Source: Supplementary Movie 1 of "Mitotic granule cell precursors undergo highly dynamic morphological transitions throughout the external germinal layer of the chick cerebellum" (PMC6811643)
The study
The authors label granule cell precursors sparsely by electroporating the rhombic lip of chick embryos with a GFP plasmid, then use fixed tissue and live slices to examine the shape and behaviour of single cells in the external germinal layer, the zone where these precursors multiply.

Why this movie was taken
Fixed tissue shows a cell's shape at only one moment, so live cells were followed over time. Embryos were electroporated at E4 with Tol2:GFP, which integrates into the genome; at E14 the cerebellum was cut into 250 µm sagittal slices, set in collagen and filmed on a confocal microscope with a 20x objective, one time point every 20 min. Single panel; GFP-labelled cells appear dark on a pale background, from a projection of selected z-planes. The printed clock runs from 0 to 780 min. A blue arrow in the first frame points to one cell. The length of the scale bar is not stated for this movie, nor is the position of the pial surface.

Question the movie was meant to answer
What do the shape, processes and position of a labelled precursor do over time, and does the cell divide?

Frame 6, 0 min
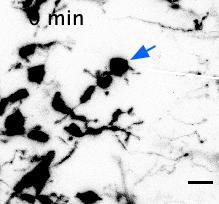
Granule cell precursors leave the rhombic lip, spread over the cerebellar surface and multiply in the external germinal layer. Other work shows that Sonic hedgehog from Purkinje cells drives this proliferation, and that Atoh1 helps keep the precursors cycling. Cells that exit the cycle grow parallel fibres and migrate inward to become granule neurons. The integrated GFP passes to daughters and fills the cytoplasm, so it reports lineage and shape but not cell-cycle stage. Filming the same cells tests whether their processes mark a fixed state, such as migration or differentiation, or are remodelled while the cells still cycle.

At the start, the labelled cells already differ widely in form. The arrowed cell has a large, compact, nearly round soma with only a few short, fine processes, and it touches a smaller cell bearing several thin projections. Below them, elongated cells extend thick processes, one ending in a branched arbour, while other somata look compact or angular. The arrowed cell may be rounding up for mitosis, but it could equally be an interphase cell with few processes, and neither chromatin nor a furrow can be seen. The largest masses are probably overlapping cells merged by projection. With the pia unmarked, the direction of these processes cannot yet be read as inward or outward.

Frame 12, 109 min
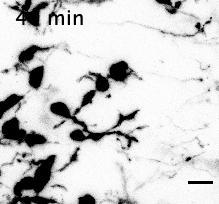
The precursors remodel their outlines and processes within two time points; the printed clock, partly hidden, reads about 40 min. The elongated cell with a thick process loses its pointed rear extension and becomes smooth and pear-shaped, mostly by 20 min, yet it keeps that process. The soma just below it also smooths and narrows at its neck, while the tips of the neighbouring arbour rearrange. This speed fits actin-driven protrusion and retraction, with actomyosin contraction probably drawing in the rear, though neither is labelled. Smoothing alone does not show entry into mitosis.

The arrowed cell stays large, rounded and undivided, and its fine processes now extend farther on the side away from its neighbour. That cell's thin projections have bent into longer curved ones. Most somata shift together, probably by slice drift, so migration is not established. The large lower mass now separates into at least two bodies, supporting overlap of cells in projection.

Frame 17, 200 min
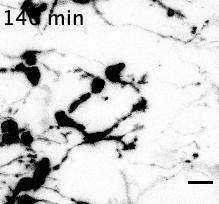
One precursor moves its soma along its own process. By the printed clock the soma sits behind a narrow neck at 40 and 60 min; by 80 min it fills the swelling at the branch point, then stays near there to 140 min. This fits saltatory nucleokinesis, with microtubules and actomyosin probably moving the nucleus, though neither is labelled. Its neighbours do not share the jump, so drift cannot explain it. Meanwhile one forward branch lengthens to a broad tip and the other persists. A thin strand now meets the rear, perhaps a trailing process or another cell's overlapping one. The pear-shaped neighbour thickens into its process, possibly starting a similar move.

The arrowed cell stays round until about 80 min, then becomes angular and bean-shaped and grows a branched process without dividing, which weakens the mitotic reading: roundness here was a passing interphase shape. In the left-hand cluster, one cell retracts its point and rounds up, and clefts separate bodies by 140 min; division or overlap could explain that.

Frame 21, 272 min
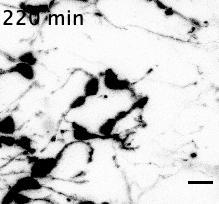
The precursors move their somata forward along existing processes, one cell after another. The pear-shaped cell, suspected earlier of starting to move, now does so: between 140 and 200 min on the printed clock its bulk flows down its process while the rear tapers, and by 220 min the soma is compact again near the process base. The soma ahead leaves the branch point after 160 min and enters the upper process, whose tip becomes smoother and thicker. As the two bodies separate, the lower arbour stays joined to the follower by a strand, so the earlier "fork" may be two overlapping cells rather than one cell choosing a branch.

The strand at the rear now looks like a process from the lower-left cluster: its free end swells like a growth cone and curls away, as the soma behind thickens toward it.

The arrowed cell shifts its bulk into the base of its process and extends a thin side branch without dividing, so its round shape gave way to polarised movement or remodelling. From 160 min its long process runs to the leading cell's broad tip and stays joined to it or overlapping it. Precursors may be touching here, but projection could also stack them at different depths.

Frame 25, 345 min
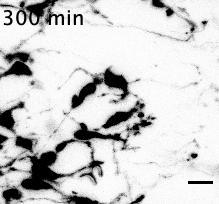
The precursors advance in steps, a local swelling forming in a process before the soma follows. The leading cell's soma moves into the swelling ahead of its neck by 240 min on the printed clock, then becomes spindle-shaped and mostly pauses; its broad tip shrinks, leaving a beaded zone mingled with the arbour. The beading may reflect tip disassembly or local stress, but the soma stays intact. In the lower-left cluster a soma rounds at the base of its curved process, and by 300 min a swelling lies beyond a narrow neck, probably a cytoplasmic dilation before nuclear movement. That process's free end meets a thickening second process; contact or overlap could explain this.

The arrowed cell's round neighbour and the spindle-shaped body beyond it have lain end to end since the start. A gap parts them at 240–260 min, a neck joins them at 280 min, and by 300 min they are broadly fused. Two bodies becoming one argues against division; a soma and its dilation linked by a thin neck fit better, though two touching cells remain possible. A thin, straight strand runs on from the spindle toward the lower-left cluster, probably this cell's leading process.

The arrowed cell shortens its side branch, thins its long process until the link with the leading cell is lost, and sprouts short projections near its front, still undivided.

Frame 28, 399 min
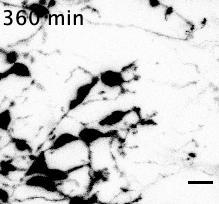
A precursor in the lower-left cluster carries its soma through the narrow neck into the swelling ahead. On the printed clock, the round soma still sits behind the neck at 320 min; by 340 min its former site is empty and the swelling is soma-sized, and by 360 min only a thin strand trails behind. This supports the earlier reading of a dilation preceding nuclear translocation and argues against division there. Microtubule pulling and actomyosin probably drive it; in migrating granule neurons elsewhere, blocking myosin II slows the nucleus (PMC4289176). The branched ending where its descending process meets a second process collapses into a ragged tuft.

The moved soma now lies close behind the follower, which shifts slightly forward and draws in a small hook at its rear. The leading cell's beaded tip regains a continuous, forked form while its soma stays put, so the beading looks like reversible remodelling, not degeneration.

The arrowed cell becomes compact and rounded again, but sprouts branched processes from its far side; it has not divided. Its neighbour's round lobe flows into the spindle beyond until they form one tapering body of roughly the same total area. That favours one cell moving its soma into a dilation, away from the arrowed cell, with a thin tail left behind.

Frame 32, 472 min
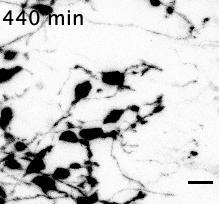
The precursors mostly remodel their processes while their somata pause, but the arrowed cell's neighbour completes a soma step. By 400 min on the printed clock it has withdrawn its upper tail, leaving a small remnant, and become a teardrop. Its centre lies most of a soma width from its place at 240 min, on the side where the spindle was, so that swelling was probably a dilation that received the nucleus. Its process on that side thickens before thinning and fraying, which fits an unsteady leading process.

In the lower-left cluster, a second, spindle-shaped soma pulls clear of its neighbour and rounds up by 420 min. By 440 min a small swelling sits ahead of it, its links to soma and strand too faint to follow. This fits a dilation forming before another nuclear step; process breakdown is possible, and the swelling is too small to suggest an equal division.

The lower-left soma that moved earlier now lies behind the follower: it withdraws its rear tail by 400 min and compacts as its descending process thickens at the base. The leading cell extends its forked, beaded tip while its soma stays put, so tip growth and soma movement are uncoupled.

The arrowed cell turns from rounded to boxy and extends its far-side branches, still undivided.

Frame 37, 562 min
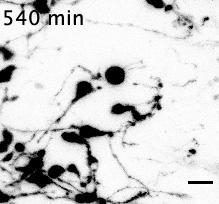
The arrowed precursor now appears to be entering mitosis. By the printed clock it keeps a branched process on an irregular soma until 500 min, draws its bulk into a smooth teardrop by 520 min, and is almost perfectly spherical at 540 min, with only faint threads left where the process stood. Its earlier roundness passed with short processes still attached; this rounding is more complete and rapid. Cortical actomyosin tension and osmotic swelling probably drive it, as in other mitotic cells, and the threads may be retraction fibres. Without chromatin or a furrow, division is not yet shown; rounding from stress remains possible.

The leading cell ends its pause: its soma rounds behind a neck, then its bulk flows around the bend into the lower beaded process by 540 min, leaving a smaller rear lobe. The arrowed cell's neighbour lengthens its leading process, while its soma holds the place it reached by 400 min. The follower shows a clearer, longer trailing strand.

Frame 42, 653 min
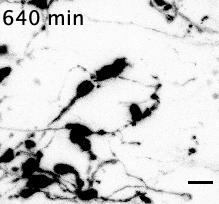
The arrowed precursor divides. By the printed clock it stays spherical to 580 min, lengthens into an oval at 600 min, and is a constricted, two-lobed body with a rough outline by 620 min. This sequence fits anaphase elongation, then cleavage, normally by an actomyosin ring, with the roughness probably cortical blebbing or new protrusions. At 640 min the lobes lie end to end on a tilted axis, still touching, so completed abscission cannot be judged. The cell bore branched processes about 40 min before rounding, so these did not mark cell-cycle exit; it withdrew most of them for mitosis.

The follower reverses: between 540 and 640 min its soma slides about half its length back toward its trailing strand, while its forward process thins to a beaded thread. The leading cell's rear lobe narrows its link almost to nothing at 580 min, then moves to the bend by 620–640 min, trailing a thread. That lobe probably held the nucleus, so the earlier forward flow was a dilation ahead of it. The second lower-left soma likewise merges into its small swelling and bends down the process, supporting another nuclear step. The cell with the descending process moves its soma into the process base.

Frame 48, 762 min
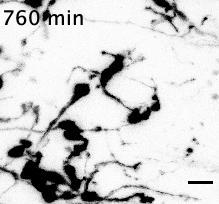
The daughters of the arrowed precursor regrow processes almost as soon as they are born. By the printed clock, the upper daughter sprouts fine projections by 660 min and the lower one a short hook by 680 min, well within an hour of cleavage. At 700 min they are two bodies joined at a narrow waist, confirming the division. The lower daughter's single process then lengthens to meet the leading cell by 720 min, as contact or overlap, while the upper daughter keeps several branched processes. Rapid actin and microtubule regrowth probably drives this. Their different shapes need not mean different fates. By 760 min the waist has partly filled in, probably because the daughters overlap, so abscission remains unjudged.

The follower keeps backing along its rear strand. The leading cell shifts more bulk toward its tip. The cell with the descending process stretches into an irregular chain down it, still linked to the follower. The arrowed cell's former neighbour thickens its process base, perhaps preparing another soma step, since its soma has barely shifted since 400 min.

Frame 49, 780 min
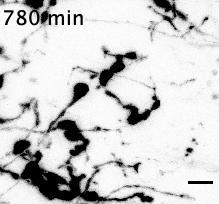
The waist between the daughters deepens again, leaving two rounded bodies, so its partial filling at 760 min was a brief overlap or shape change. The upper daughter turns its fine projections into a T-shaped process with a swelling in one arm, either a broad growth cone or a dilation. The lower daughter's process loses its visible link to the soma while thickening beside the leading cell. It may have thinned at its base, or it may have belonged partly to the leading cell, so its earlier assignment to the daughter is less secure.

The second lower-left soma completes its fusion with the swelling ahead and leaves its former site empty, another nuclear step. The arrowed cell's neighbour instead rounds its soma and thins and shortens its process, so the suspected second soma step did not follow.

Over 13 h, one precursor grew branched processes, withdrew most of them, divided, and produced daughters that regrew processes. Process shape therefore did not mark cell-cycle exit in this cell; the daughters' fates remain unknown.

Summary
Granule cell precursors multiply in the external germinal layer. Other work shows that Sonic hedgehog from Purkinje cells drives this, before cells exit the cycle, grow parallel fibres and migrate inward (PMC7843939). In this slice the labelled cells continually rebuilt their processes, and some also moved their somata. On the printed clock, one soma advanced along its process by 80 min, and its follower moved between 140 and 200 min, then backed up from 540 min. A lower-left soma passed through a narrow neck into a swelling ahead by 360 min, and the arrowed cell's neighbour made a similar step by 400 min. These steps fit nuclear movement by microtubules and actomyosin, though neither was labelled.

The arrowed precursor began round, grew a branched process by 140 min, and rounded again at 360 min while still bearing branches. It withdrew most of them between 500 and 540 min, stayed spherical to 580 min, elongated at 600 min and was constricted by 620 min. Its daughters sprouted processes by 660–680 min, and the upper one had a T-shaped process at 780 min.

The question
The movie answers this clearly for division and shape in one cell, and partly for position. The arrowed precursor repeatedly changes form, from round (0 min) to bent with a branched process (220 min) to compact with far-side branches (360 min). It then rounds (540 min), divides (600–640 min) and leaves two bodies (700 and 780 min). A branched process therefore did not mean cell-cycle exit here. Its soma wandered less than one cell diameter before mitosis and divided within about half a diameter of where it began, so process growth did not carry it away. The unmarked pia prevents assigning its layer. Chromatin was not labelled and abscission could not be judged. Two other movies of the study also show precursors withdrawing processes, rounding and cleaving, but these few cells cannot show how common this is.

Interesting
The upper daughter put out processes on roughly the side where its mother's branches had been. In Supplementary Movie 3, daughters likewise sprouted along their mother's former process axis. Mitotic retraction fibres or a retained cortical mark may guide regrowth, or outside cues may simply persist. Confidence is low, from two divisions. Membrane and F-actin reporters filmed every 2–3 min, with laser cutting of the fibres, would test it.

The follower first moved forward, then grew a long rear strand and, from 540 min, slid back toward it as its forward process thinned. Precursors may reverse polarity rather than migrate in one direction. Confidence is moderate, because projection could hide overlapping cells. Centrosome and Golgi markers in full z-stacks would show whether internal polarity turns first.

The leading cell extended its tip while its soma paused, and swellings preceded several soma steps, so growth and nuclear movement may be controlled separately. In migrating granule neurons, the process base also dilates before the soma moves (PMC4289176). Confidence is moderate to high for the sequence and low for the mechanism. Nuclear and centrosome labels, with myosin II inhibition, would test it, and a cell-cycle reporter would show whether these movers still cycle.

